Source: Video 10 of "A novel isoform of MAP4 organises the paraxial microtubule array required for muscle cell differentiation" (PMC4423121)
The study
The authors use cultured mouse C2C12 myoblasts, which can be induced to differentiate into muscle cells, and deplete isoforms of the microtubule-associated protein MAP4 with shRNA to study how microtubules are arranged and how they move.

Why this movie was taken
It is the control for the depletion experiments. A live C2C12 myoblast, 48 h after induction of differentiation, carries a control shRNA (targeting luciferase) and mEos2-Tubulin, a photoconvertible label for microtubules. For these experiments elongated cells with one nucleus were chosen, and bar-shaped regions perpendicular to the microtubule network were converted with 406 nm light, so that only tubulin in the bar is marked. The single greyscale panel appears to show the converted signal only (not stated for this movie). Images were deconvolved. Frames are about 1.6 s apart; the printed clock runs from -4.20 s to 60.60 s, with negative times presumably before conversion. Scale bar 10 µm.

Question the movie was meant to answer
What happens to the marked microtubule segments after conversion: do they move, and if so how often, how fast and in what direction relative to the long axis of the cell?

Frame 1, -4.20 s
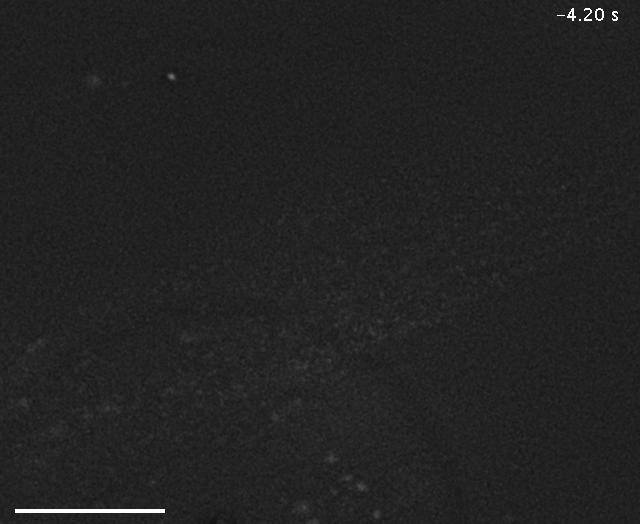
This differentiating myoblast is elongating in preparation for fusion, and its microtubules are the tracks and struts of that shape. In muscle cells generally, differentiation shifts microtubule nucleation from the centrosome to the nuclear envelope, and the array becomes roughly parallel to the cell's long axis. Plus ends grow and shrink, motors such as kinesin and dynein can slide whole filaments, and MAPs such as MAP4 bind along the lattice and can influence both stability and motor access. The control shRNA should leave MAP4 in place.

Converting mEos2 is irreversible, so a marked stretch of lattice becomes a fixed reference. Growth at a tip cannot move it; only transport of the polymer can. Shrinkage through the mark would erase it, and freed converted dimers would diffuse away.

At this point the cell has not yet been converted, and its tubulin is essentially silent: no bar and no filaments are resolved. A barely raised, grainy haze runs obliquely and probably outlines the elongated cell body, from weak spontaneous conversion or autofluorescence. The few scattered bright puncta, already present without conversion, are probably autofluorescent vesicles or debris, and should not be mistaken later for moving microtubule pieces.

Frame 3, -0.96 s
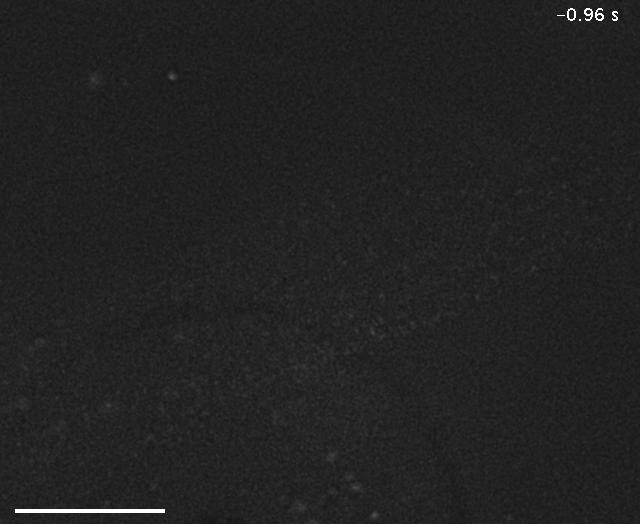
The myoblast's tubulin is still unmarked, and nothing in the cell visibly rearranges over these three seconds. No bar and no filament appears, so this interval serves as the baseline. The microtubules are presumably growing, shrinking and perhaps sliding all the while, but without converted mEos2 on the lattice none of that can be seen.

The larger puncta hold their places to within a fraction of a micrometre, which suggests that the cell and the stage are steady. Later displacement of several micrometres along the cell axis would therefore be hard to blame on whole-cell drift. The finer grains along the cell body change from frame to frame without any traceable path, as expected of noise sharpened by deconvolution rather than of transported cargo. The haze and a few of the dimmer spots fade slightly, probably through bleaching or a small focus change. The background is therefore not building up before the conversion pulse.

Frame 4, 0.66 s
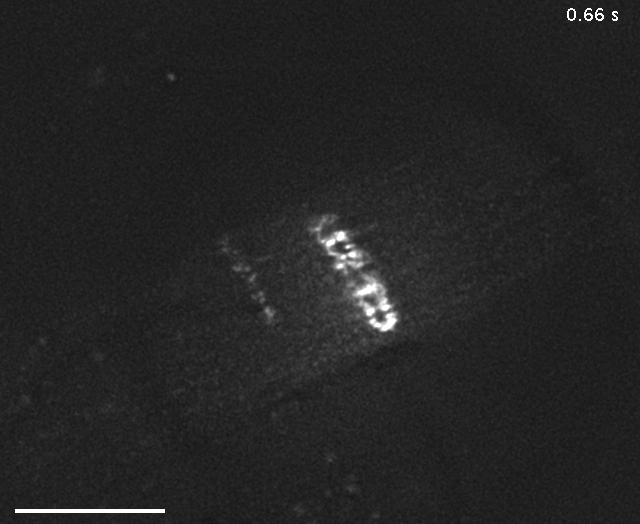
The myoblast's microtubules now carry their reference mark: the conversion pulse fell between these frames and switched on mEos2-Tubulin in a bar about 9 µm long and 2 µm wide, lying across the cell's long axis. The bar is broken into bright patches and short streaks with dark gaps, as expected if it cuts through separate microtubules or bundles, although deconvolution may exaggerate the ring-like outlines.

The haze around it, probably converted free dimers, since tubulin diffuses several micrometres within a second, stops at both sides of the cell. The cell is therefore only about 11-12 µm wide here, and each end of the bar, the brighter and the dimmer, lies about 1-1.5 µm from a cell edge.

A fainter parallel row lies roughly 6 µm away along the cell. It is probably stray conversion light: another cell recorded the same way, lying at a different angle, shows a faint row at nearly the same offset from its bar. Transport would need about 4 µm/s and a whole row moving in register, whereas known microtubule motors typically move at around 1 µm/s.

Faint thin streaks beside the bar could be stray conversion or displaced segments; one frame cannot decide, so no transport is established yet.

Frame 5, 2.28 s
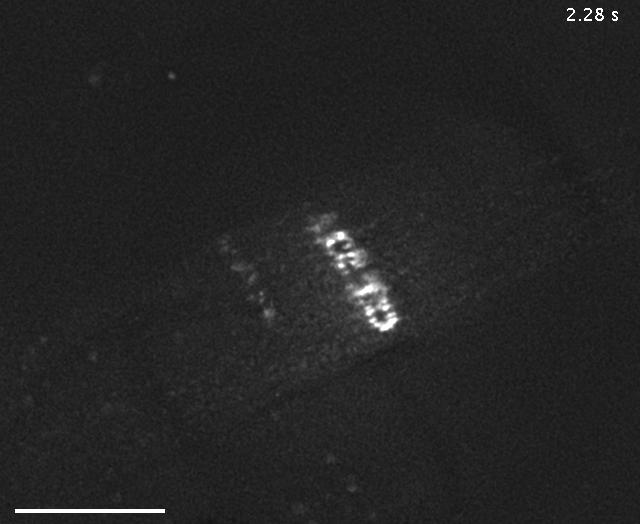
The myoblast's marked microtubules mostly hold still over these 1.6 s. The main patches at both ends of the bar stay within about 0.1-0.2 µm of where they were, whereas a filament carried at 1 µm/s would have moved about 1.6 µm. Most of this lattice is therefore probably anchored, by crosslinks within bundles or by attachment to other structures, or its motor forces are balanced. The persisting bar also fits tubulin locked in polymer, since free dimers would have spread by several micrometres.

The fainter parallel row also stays put, dimmer and slightly re-patterned. This supports weak conversion in place rather than transport from the main bar.

Small changes occur at the bar's flanks: a thin curved thread at its dimmer end blurs into a patch, and a faint tuft on the side facing the second row becomes clearer. These could be bending, a small focus change or the first slight sliding; none has a traceable path yet. A faint streak on the other side stays nearly where it was.

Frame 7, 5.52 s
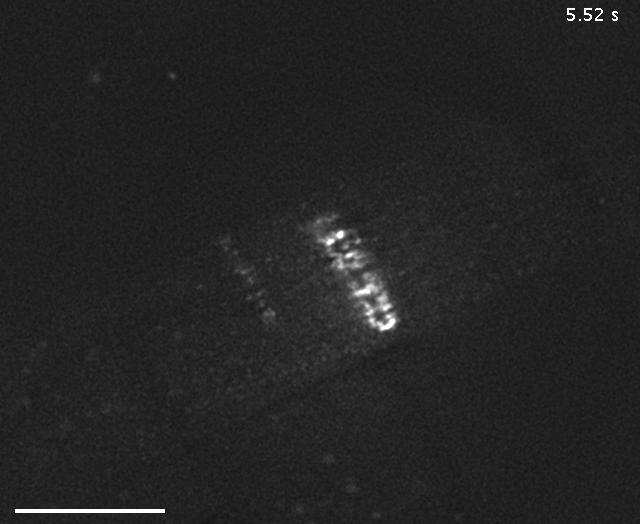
The myoblast's marked microtubules stay largely in register, but the dimmer half of the bar begins to fray by a few tenths of a micrometre along the cell axis. Its ring-like cluster opens over the 3.2 s: the two brightest spots hold still, while weak signal appears just outside the cluster, clearly only on the flank away from the second row, and nearby patches dim. Neither half of the bar shifts as a block by more than 0.05 µm, which argues against drift of the whole cell. A minority of filaments may be sliding at about 0.1 µm/s, far below the roughly 1 µm/s of an unloaded motor, as expected if crosslinks or MAPs resist. Bending or small focus changes could look the same, and no single segment can be tracked leaving the bar.

The brighter end keeps its outline, so that lattice is probably anchored more firmly. Local dimming could reflect shrinkage through the mark, bleaching or defocus. The second row fades in place, and the curved thread at the dim end reappears, so its earlier blurring was probably bending or focus.

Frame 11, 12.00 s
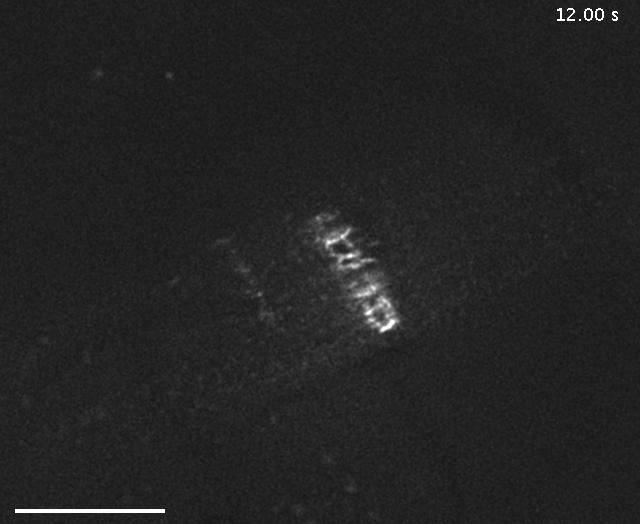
The myoblast's marked microtubules may be starting to shear past one another along the cell axis, while the bar as a whole stays put. In the dimmer half, the two brightest spots merge into one oblique streak. One end of it holds still while the other reaches about 0.5 µm further, away from the second row. A neighbouring streak also pokes out on that side by 0.3-0.5 µm, below 0.1 µm/s. Plus-end growth would add mostly unmarked tubulin, with only a little from diffusing converted dimers, so a lengthening mark could mean that overlapping filaments slide apart, by motors working against crosslinks or MAPs. Tilting into focus could look the same.

The converted haze beside the bar has fallen by about half since 0.66 s, while the bar itself has lost only about a quarter. Free dimers are therefore probably dispersing along the cell, leaving mainly polymer in the mark.

The middle patch dims and frays on both flanks, whereas the brighter end straightens but barely shifts, still suggesting firmer anchorage. The second row fades further in place. A faint speck appears beyond it late in the interval, but no path links it to either row, so long-range transport is not yet shown.

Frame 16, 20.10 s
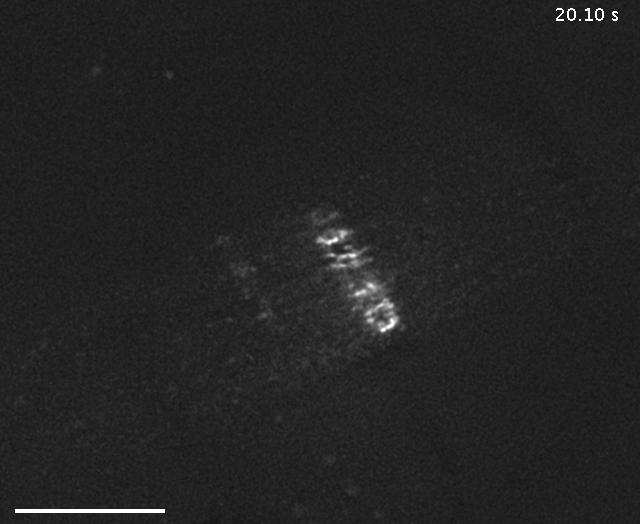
The myoblast's dimmer-half microtubules now shift the other way along the cell's long axis, as if some filaments slide slowly back and forth. The oblique streak's bright end facing the second row, which had held still until 12 s, shifts about 0.5 µm toward that row, and its far end draws back by about 0.3 µm, so the streak moves roughly as a unit. The two neighbouring streaks reach about 0.3 µm further toward the row. The ring-like cluster opens into roughly parallel strands, as expected if overlapping filaments are drawn past one another. The streak's rate, about 0.06 µm/s, is near that of dynein sliding one microtubule over another in vitro, about 0.01-0.05 µm/s with frequent pauses for the brain motor (PMC3762337); motors working against crosslinks or MAPs, perhaps including MAP4, would also fit. Straightening or tilting into focus could mimic part of it.

The brighter end keeps its place, so whole-cell drift is an unlikely cause. The middle patch dims, through bleaching, focus change or some loss of marked polymer. A faint thread beyond the far flank is briefly clearer around 15 s, then lost; no segment can yet be followed over several micrometres.

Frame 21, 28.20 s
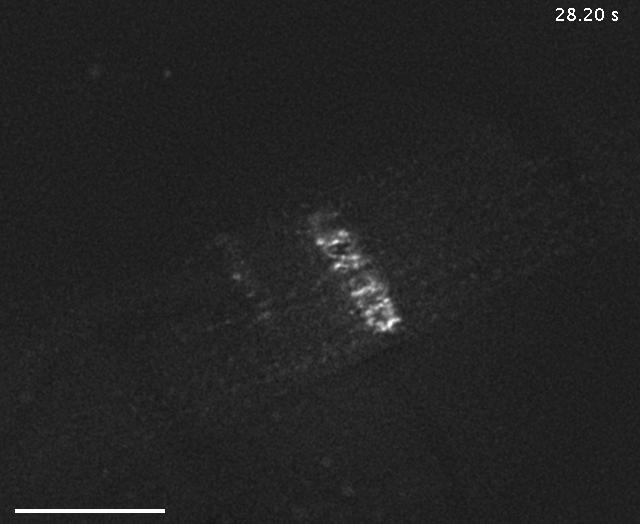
The myoblast's marked lattice mostly stays where it was converted, and the shear seen in the dimmer half does not continue as steady transport. The two streaks that had reached toward the second row draw back by about 0.1-0.3 µm into a more compact patch, and their far ends also pull in. The neighbouring oblique streak separates into two spots around a dark gap. A motor sliding filaments in one direction should keep carrying them. This reversal therefore weakens the sliding reading: some of that lengthening was probably bending, focus change or deconvolved texture, although back-and-forth motor forces could also produce it.

At the brighter end, the ring-like cluster fills into a mesh without leaving its place, so its lattice probably flexes or changes height while remaining anchored. The middle patch also changes pattern in place, suggesting that its earlier dimming was not simply lost polymer. The second row remains at its original distance, and no segment can be followed out of either row.

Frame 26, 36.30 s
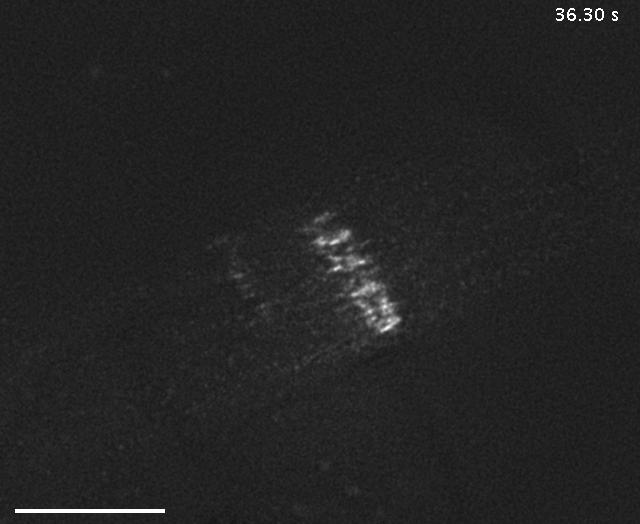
The myoblast's microtubules remain anchored where they were marked, and their parallel layout becomes easier to read. Between about 31 and 33 s, the ring-like cluster in the dimmer half gives way to separate streaks along the cell axis, a pattern that then persists, and by 36 s the mesh at the brighter end resolves into strands too. The marked lattice does not become sharper overall, so a common refocusing is not a sufficient explanation; local flexing or slight sliding of individual filaments fits as well. Individual streak tips reach only about 0.3-0.5 µm further out, on both flanks, and the longest, pointing at the second row, has already begun to draw back by 36 s, so sustained sliding is not shown.

Faint threads several micrometres long now stand out along the cell edge and between the two rows, with no traceable path from the bar. They could be lattice built from converted dimers diffusing in the cytoplasm, or filaments that were marked weakly and come into view as the haze clears. The second row keeps its distance, and no segment leaves either row.

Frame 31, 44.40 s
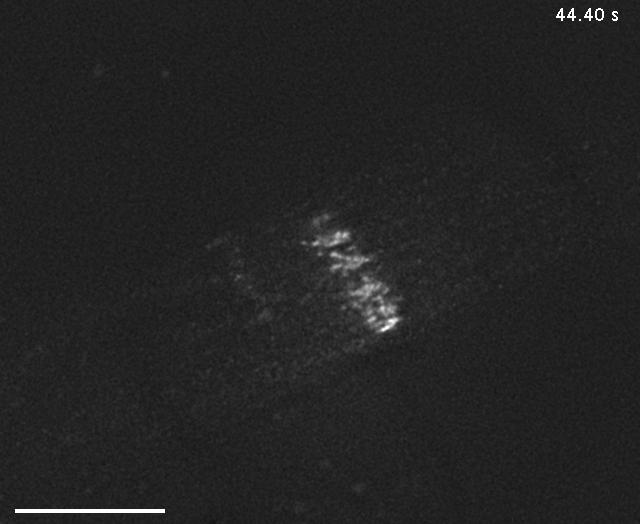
The myoblast still holds nearly all its marked lattice at the conversion site, but one segment in the dimmer half now gives a better candidate for local sliding. Its outline is roughly steady until about 41 s. A thin tip with a brighter bead then projects toward the second row and lies about 0.7 µm further out by 44 s, roughly 0.2 µm/s along the cell axis. A late start beside nearly stationary neighbours fits a motor briefly overcoming crosslinks or MAP resistance better than cell drift. Bending into focus remains possible, since only the last two frames show the tip and no whole segment detaches.

The adjacent patch rearranges into crossing strands, and the mesh toward the brighter end changes texture in place while its brightest part stays fixed, suggesting flexing of an anchored array. The faint threads along the cell edge and between the rows persist in most frames, so they are probably real filaments rather than a passing haze, although whether they were newly built from converted tubulin or weakly marked is undecided. The second row stays in place and remains faint.

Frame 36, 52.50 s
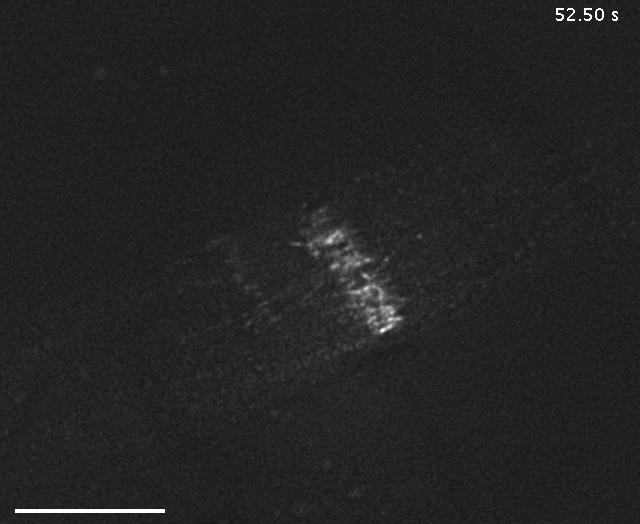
The myoblast's microtubules still hold the bar in place, while the thin tip in the dimmer half strengthens the case for local sliding. The tip hovers or becomes indistinct for most of the interval, then lies about 0.6 µm nearer the second row at 52.5 s, nearly all of it in the last step. Such stop-and-go motion along the cell axis fits a motor repeatedly stalled by crosslinks or MAPs and then released. However, one frame cannot exclude another filament coming into focus.

A second candidate appears on the opposite flank. A short bright piece moves about 0.4 µm away from the bar between 46 and 47.6 s, then stays put, and at 47.6-49.3 s a faint thread continues outward from it along the cell axis. A compact spot appears about 2.6 µm further along the same line at 50.9 s. A single filament carrying both is possible, but the spot's arrival was not seen, so it could be a vesicle or refocused spot.

Nearer the brighter end, the mesh opens into a curved outline about 1 µm across, seen in the last two or three frames, while the brightest part stays fixed. Some microtubules may be bowing under compression between anchors, though deconvolution can also round crossing strands into a ring.

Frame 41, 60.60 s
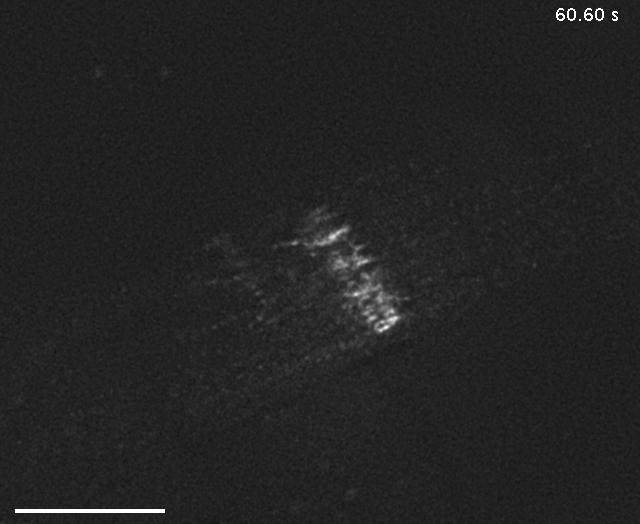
The myoblast's microtubules end the movie largely where they were marked. The thin tip in the dimmer half holds its new position from 52.5 to 59 s, so its earlier step was lasting rather than a flicker. In the last frame a fainter extension reaches about 1.2 µm beyond it toward the second row. The bright bead behind the tip moves only about 0.3 µm in that step, so the marked piece did not travel the whole distance. Another filament sliding or coming into focus ahead of it would fit, and no later frame confirms it.

On the opposite flank, the short piece and the outer spot shift together about 0.3 µm back toward the bar at 54 s, as two marks on one filament might. The piece is then lost, while the spot jitters by a few tenths of a micrometre and fades by 59 s, without steady outward transport.

The ring nearer the brighter end dissolves within about 3-5 s, so it was probably transient flexing or crossing strands rather than a lasting buckle. The brighter end resolves into paired strands in place, and the second row keeps its distance. In this control cell, resolvable motion is therefore rare, intermittent and roughly along the long axis; no whole segment visibly leaves the bar.

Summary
Microtubules in a differentiating myoblast lie roughly along its long axis, where they support the elongated shape (PMC2788420). Motors can slide them, while crosslinks and MAPs such as MAP4 (presumably intact here) may restrain them. Before conversion (-4.20 and -0.96 s) the tubulin was unmarked. By 0.66 s, converted mEos2-Tubulin marked a bar about 9 µm long, spanning most of the cell's width, plus a fainter row about 6 µm away, probably stray conversion.

Most marked lattice then stayed in place for a minute, as expected of anchored polymer; neither half of the bar moved as a block by more than about 0.1-0.2 µm. The haze of converted dimers halved by 12 s, while the bar lost about a quarter of its signal then and nearly half by the end, through bleaching, defocus or some depolymerisation. In the dimmer half, streak ends shifted 0.3-0.5 µm one way by 12 s and back by 20 s, with no sustained transport. At 31-33 s its ring-like pattern turned into separate axial streaks without overall sharpening. From about 41 s one thin tip advanced in steps toward the second row, about 1.3 µm by 52.5 s, then held to 59 s.

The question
Partly answered. Most marked segments do not move resolvably: the bar keeps its site from 2.28 to 60.60 s. The best candidate for sliding advances between 41 and 52.5 s, averaging about 0.12 µm/s, with steps of about 0.2-0.4 µm/s and pauses. It runs roughly along the cell axis, within about 30°. The faint extension in the last frame gives no speed, because the bead behind it hardly moves. On the opposite flank a short piece moves 0.4 µm out at 46-47.6 s and 0.3 µm back at 54 s, so small movements go both ways. No whole segment detaches, and refocusing remains possible. One cell cannot give a frequency or speed distribution, nor show what MAP4 does. In the one oMAP4-depleted cell recorded the same way, a short segment does separate by 2-3 µm, so such an event could have been seen here.

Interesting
1. The tip pauses for seconds, then steps. A motor may be stalled by crosslinks or MAPs and then released; dynein sliding one microtubule over another in vitro is also slow and often pauses (PMC3762337). Confidence is low to moderate: one filament, with the 52.5 s position held for 6 s. Faster, longer imaging in several focal planes, with dynein or kinesin inhibited, would test this.

2. The brighter end of the bar keeps its pattern better than the dimmer half. Both ends lie about 1-1.5 µm from a cell edge, so nearness to the cortex alone does not explain it; local bundling, filament density or height in the cell might. Confidence is moderate for the difference, low for its cause. Several bars per cell, with staining for MAP4 and crosslinkers and focal stacks, would test it.

3. Faint axial threads become distinct along the cell edge and between the rows, from about 30 s to the end. Converted dimers may have diffused there and been built into growing microtubules. Confidence is moderate that they are filaments, low for their origin, since stray conversion emerging as the haze clears could look alike. Low-dose nocodazole, or imaging converted tubulin with a plus-end marker such as EB1, would test it.

